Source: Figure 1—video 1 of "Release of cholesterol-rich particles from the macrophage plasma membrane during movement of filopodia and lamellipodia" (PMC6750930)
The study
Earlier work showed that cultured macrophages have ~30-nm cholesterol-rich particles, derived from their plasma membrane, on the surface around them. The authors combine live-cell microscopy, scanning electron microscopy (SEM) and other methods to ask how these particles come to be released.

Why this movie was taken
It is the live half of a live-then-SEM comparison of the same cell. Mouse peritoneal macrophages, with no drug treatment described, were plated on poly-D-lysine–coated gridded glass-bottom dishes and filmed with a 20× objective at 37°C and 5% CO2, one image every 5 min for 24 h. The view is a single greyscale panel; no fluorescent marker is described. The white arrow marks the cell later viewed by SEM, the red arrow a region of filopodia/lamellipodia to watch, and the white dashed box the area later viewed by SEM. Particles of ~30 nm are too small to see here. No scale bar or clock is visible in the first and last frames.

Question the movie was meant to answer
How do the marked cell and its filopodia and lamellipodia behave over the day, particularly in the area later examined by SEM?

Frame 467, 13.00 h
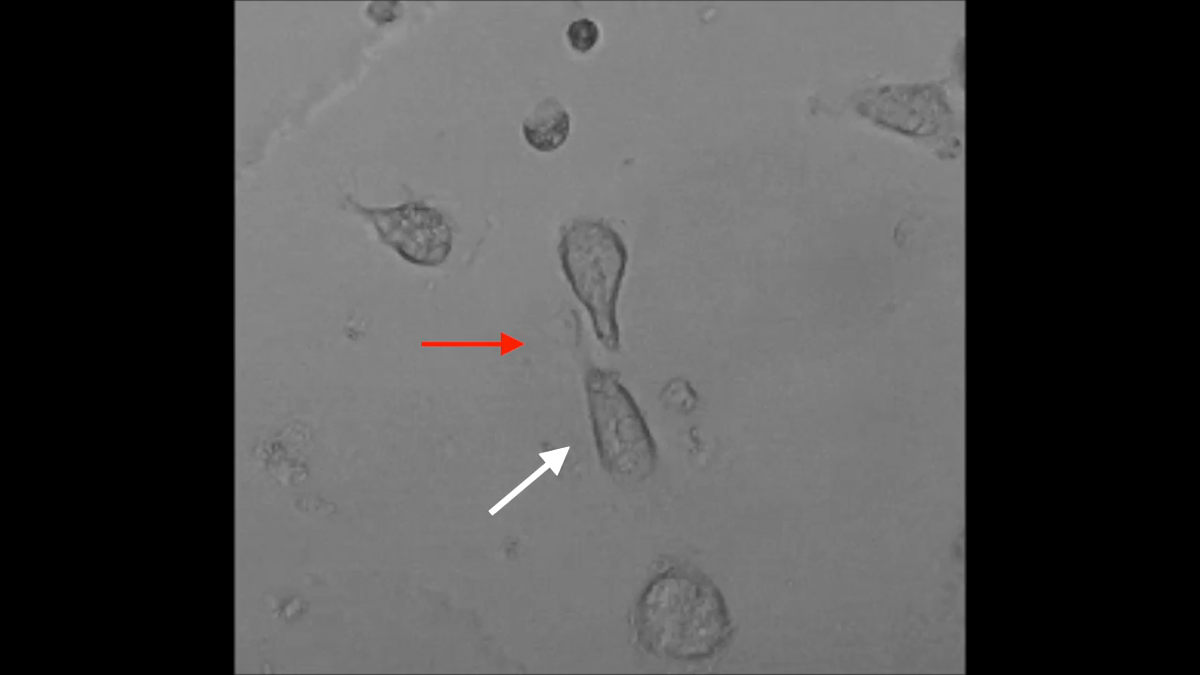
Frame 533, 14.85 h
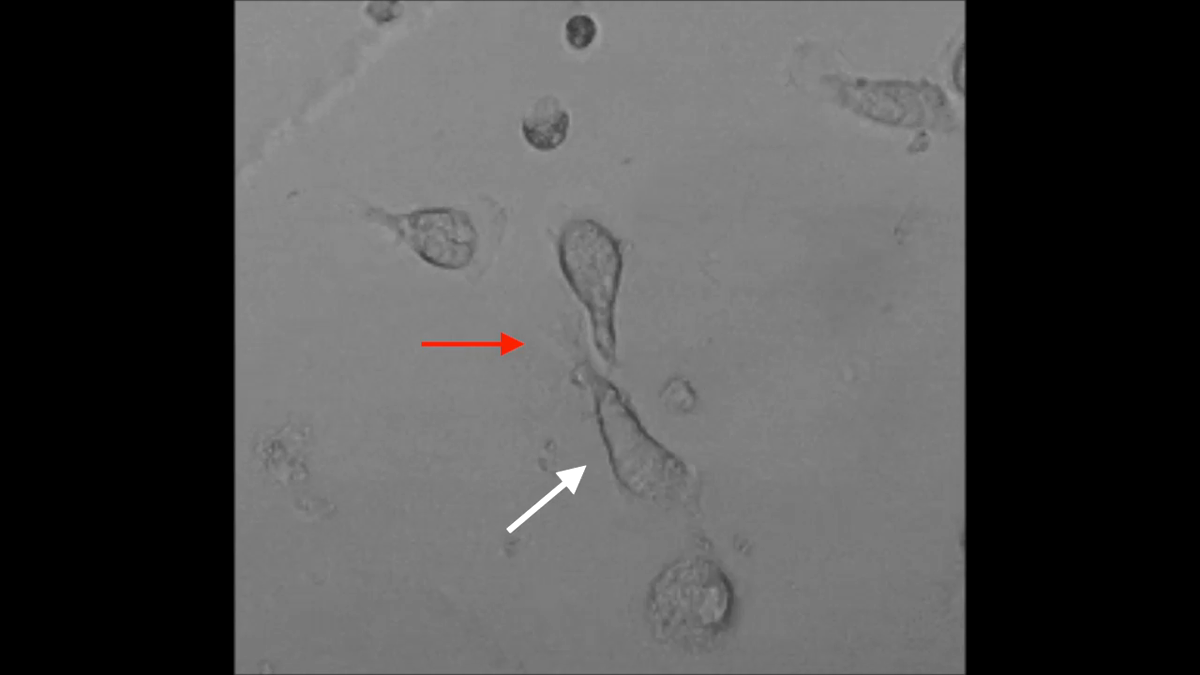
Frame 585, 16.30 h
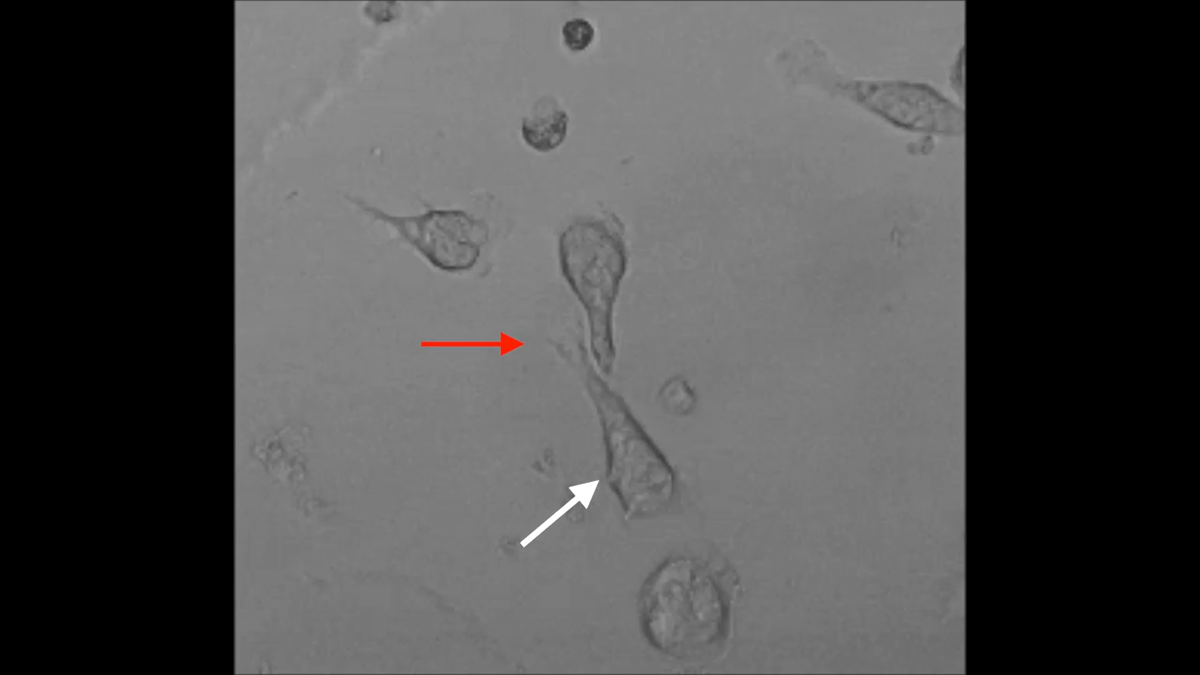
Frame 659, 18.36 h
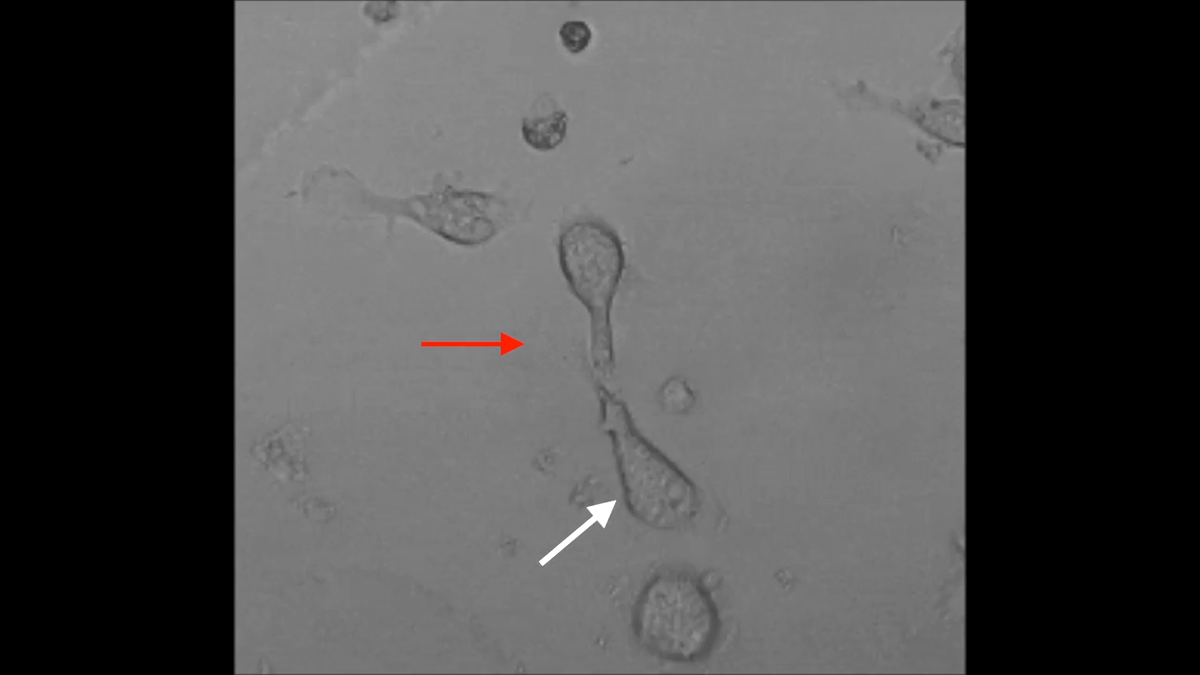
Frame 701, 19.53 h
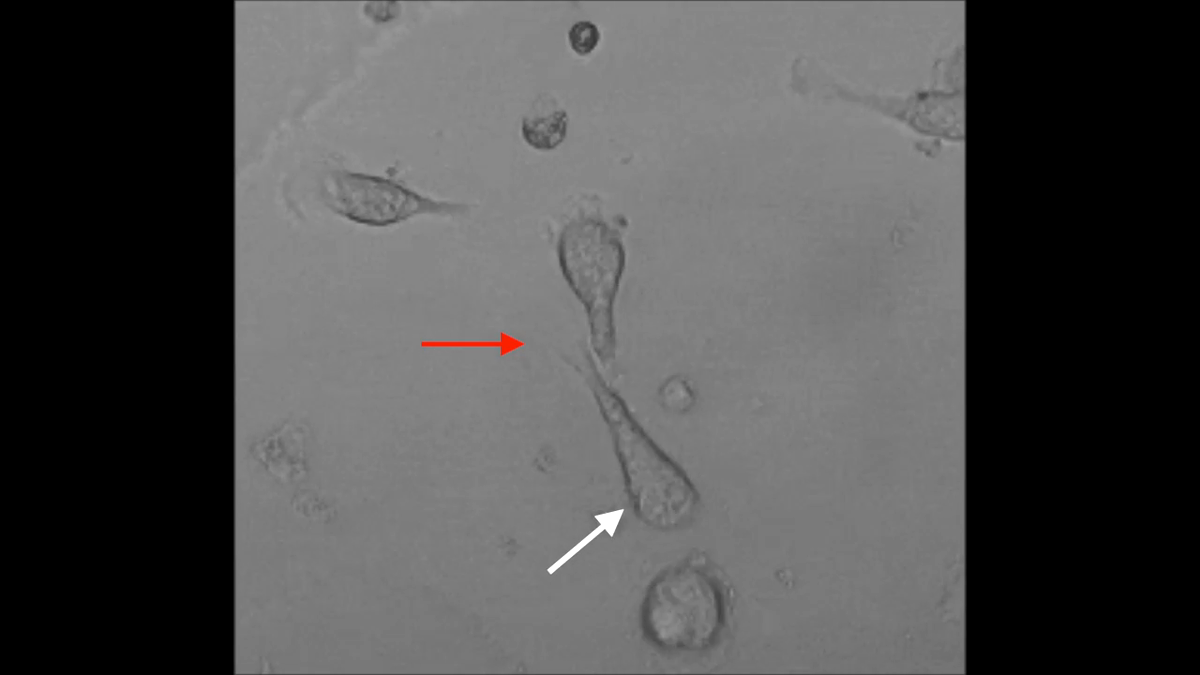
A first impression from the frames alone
Fine strands keep reappearing on the same patch and axis, perhaps as ribs of one persistent sheet. Thin strands appear at 13.0, 16.3, 17.1, 17.8, 18.5, 19.5, 20.6 and 21.2 h. Each time they point from the process to nearly the same patch, even though the cell body recedes and the thicker tip folds and re-extends (14.85, 18.36, 19.20 and 21.93 h). New filopodia might be expected to vary more in direction. Recurrence on one axis suggests a very thin adherent sheet whose ribs are seen intermittently, or regrowth along membrane left behind. This matters for the study: the apparent extension and withdrawal could partly be membrane that never left the glass.

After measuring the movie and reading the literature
Recurring macrophage strands are almost always there
In one filmed macrophage, thin strands that seem to come and go beside the cell are in fact visible in nearly every five-minute image for hours, so they look more like a slowly withdrawn edge of membrane than like new filopodia growing back each time, though the movie cannot show that a continuous sheet joins them.

Two limits come first. No membrane label or TIRF exists for this movie, so membrane between the strands cannot be tested directly. The indirect test, darkness of the interior, supports a sheet at two basal sections and fails at the two outer ones after about 17 h. And no other movie gave a clean repeat (0 of 4). Everything below concerns one cell.

The question is whether this macrophage repeatedly regrows filopodia over one patch, or whether its strands simply linger.

The strands are real. A line filter finds them in 100 of 108 acquisitions from 13 to 22 h and in 1-3 of 108 on glass. Line scans find one in 67 of 72 acquisitions from 16 to 22 h, against 1 of 36 at the same site before the fan and 0-6 of 72 at seven of eight glass placements; the eighth gave 23. So the first reader's eight 'reappearances' were samples from nearly continuous presence.

Place is fixed only for hours. A mid-section strand stays on one track in 27 of 36 acquisitions, a basal one in 19 of 26, each more than twice the random expectation. Across the whole period the fan retreats toward the cell. At 13-15 h the axis is loose and the ribs flicker, so some true regrowth there is likely.

Kymographs show the cell body standing on this glass for hours and then receding, its left boundary passing into a faint zone whose margin scarcely moves. I read this as a trailing edge withdrawn slowly. Whether it is one thin sheet with ribs (about 50%) or separate retraction fibres (about 30%) is not settled. SEM of the same cell shows a smooth flat sheet with a rim rib roughly on the patch, but only after renewed spreading at 21.3-21.7 and about 23.3 h. That spreading, and clearing of the tip section beforehand, contradict the strong claim that membrane never left.

The paper reports projection and retraction, and displays sheets and fibres, without timing persistence in the passages read. Retraction fibres that outlast a cell's withdrawal and preserve its footprint are established in dividing cells. A rough overlay places the particle lawn mostly elsewhere, on earlier footprint, so no link to particle release is shown.

What remains is modest: in this cell, strand persistence was mistaken for repeated regrowth because few frames were sampled.

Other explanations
(1) Separate retraction fibres with bare glass between them, about 30%. For: interior not darker at tip and mid; strand persistence is what fibres predict; Fig. 1 supplement 1A shows such fibres on a lawn. Against: basal darkening, flat sheet in the final SEM. (2) Repeated new filopodia, about 17% overall. For: flicker and changing axis at 13-15 h, 27 of 36 rather than near-constant presence; 5-min sampling could hide fast regrowth on the same line. Against: 27 of 36 and 19 of 26 acquisitions on one track. (3) Artefact or fixed mark, about 3%. For: one of eight glass placements gave 23 of 72. Against: 1 of 36 at the site itself before the fan. (4) The neighbour's lamella for the late arcs: not excluded.

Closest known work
Nearest opened: PMC7614879: thin actin-rich retraction fibres stay attached as cells round up in mitosis, and daughters respread along them into the old footprint. Same: long-lived strands on formerly covered glass. Different: mitotic epithelial cells, clear respreading along fibres. PMC4167701 (opened): fibroblast lamellipodia cycle over adherent filopodium shafts; minute scale, leading edge, integrin label. PMC6750930 (source, opened): membrane pulled away and left behind; persistence not timed. PMC11081009 and PMC9786993 (abstracts only): retraction fibres left at trailing edges. PMC5651867 (abstract only): repeated filopodium extension that changes direction. Left as new: only the hours-long timing of one macrophage's trailing strands in this movie.

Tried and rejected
First control patch lay on the red arrow and was replaced. Constant axis is weak evidence: it roughly follows the process. Darkness test failed at tip and mid. At 18.90 h all three sections were below threshold. Line-filter comparison across movies was not specific, and the latrunculin box was invalid. My earlier use of Fig. 7 video 1 as a partial repeat is withdrawn. One of eight glass placements gave unexplained hits. Lawn overlay is hand-placed. Searches found no direct macrophage match.

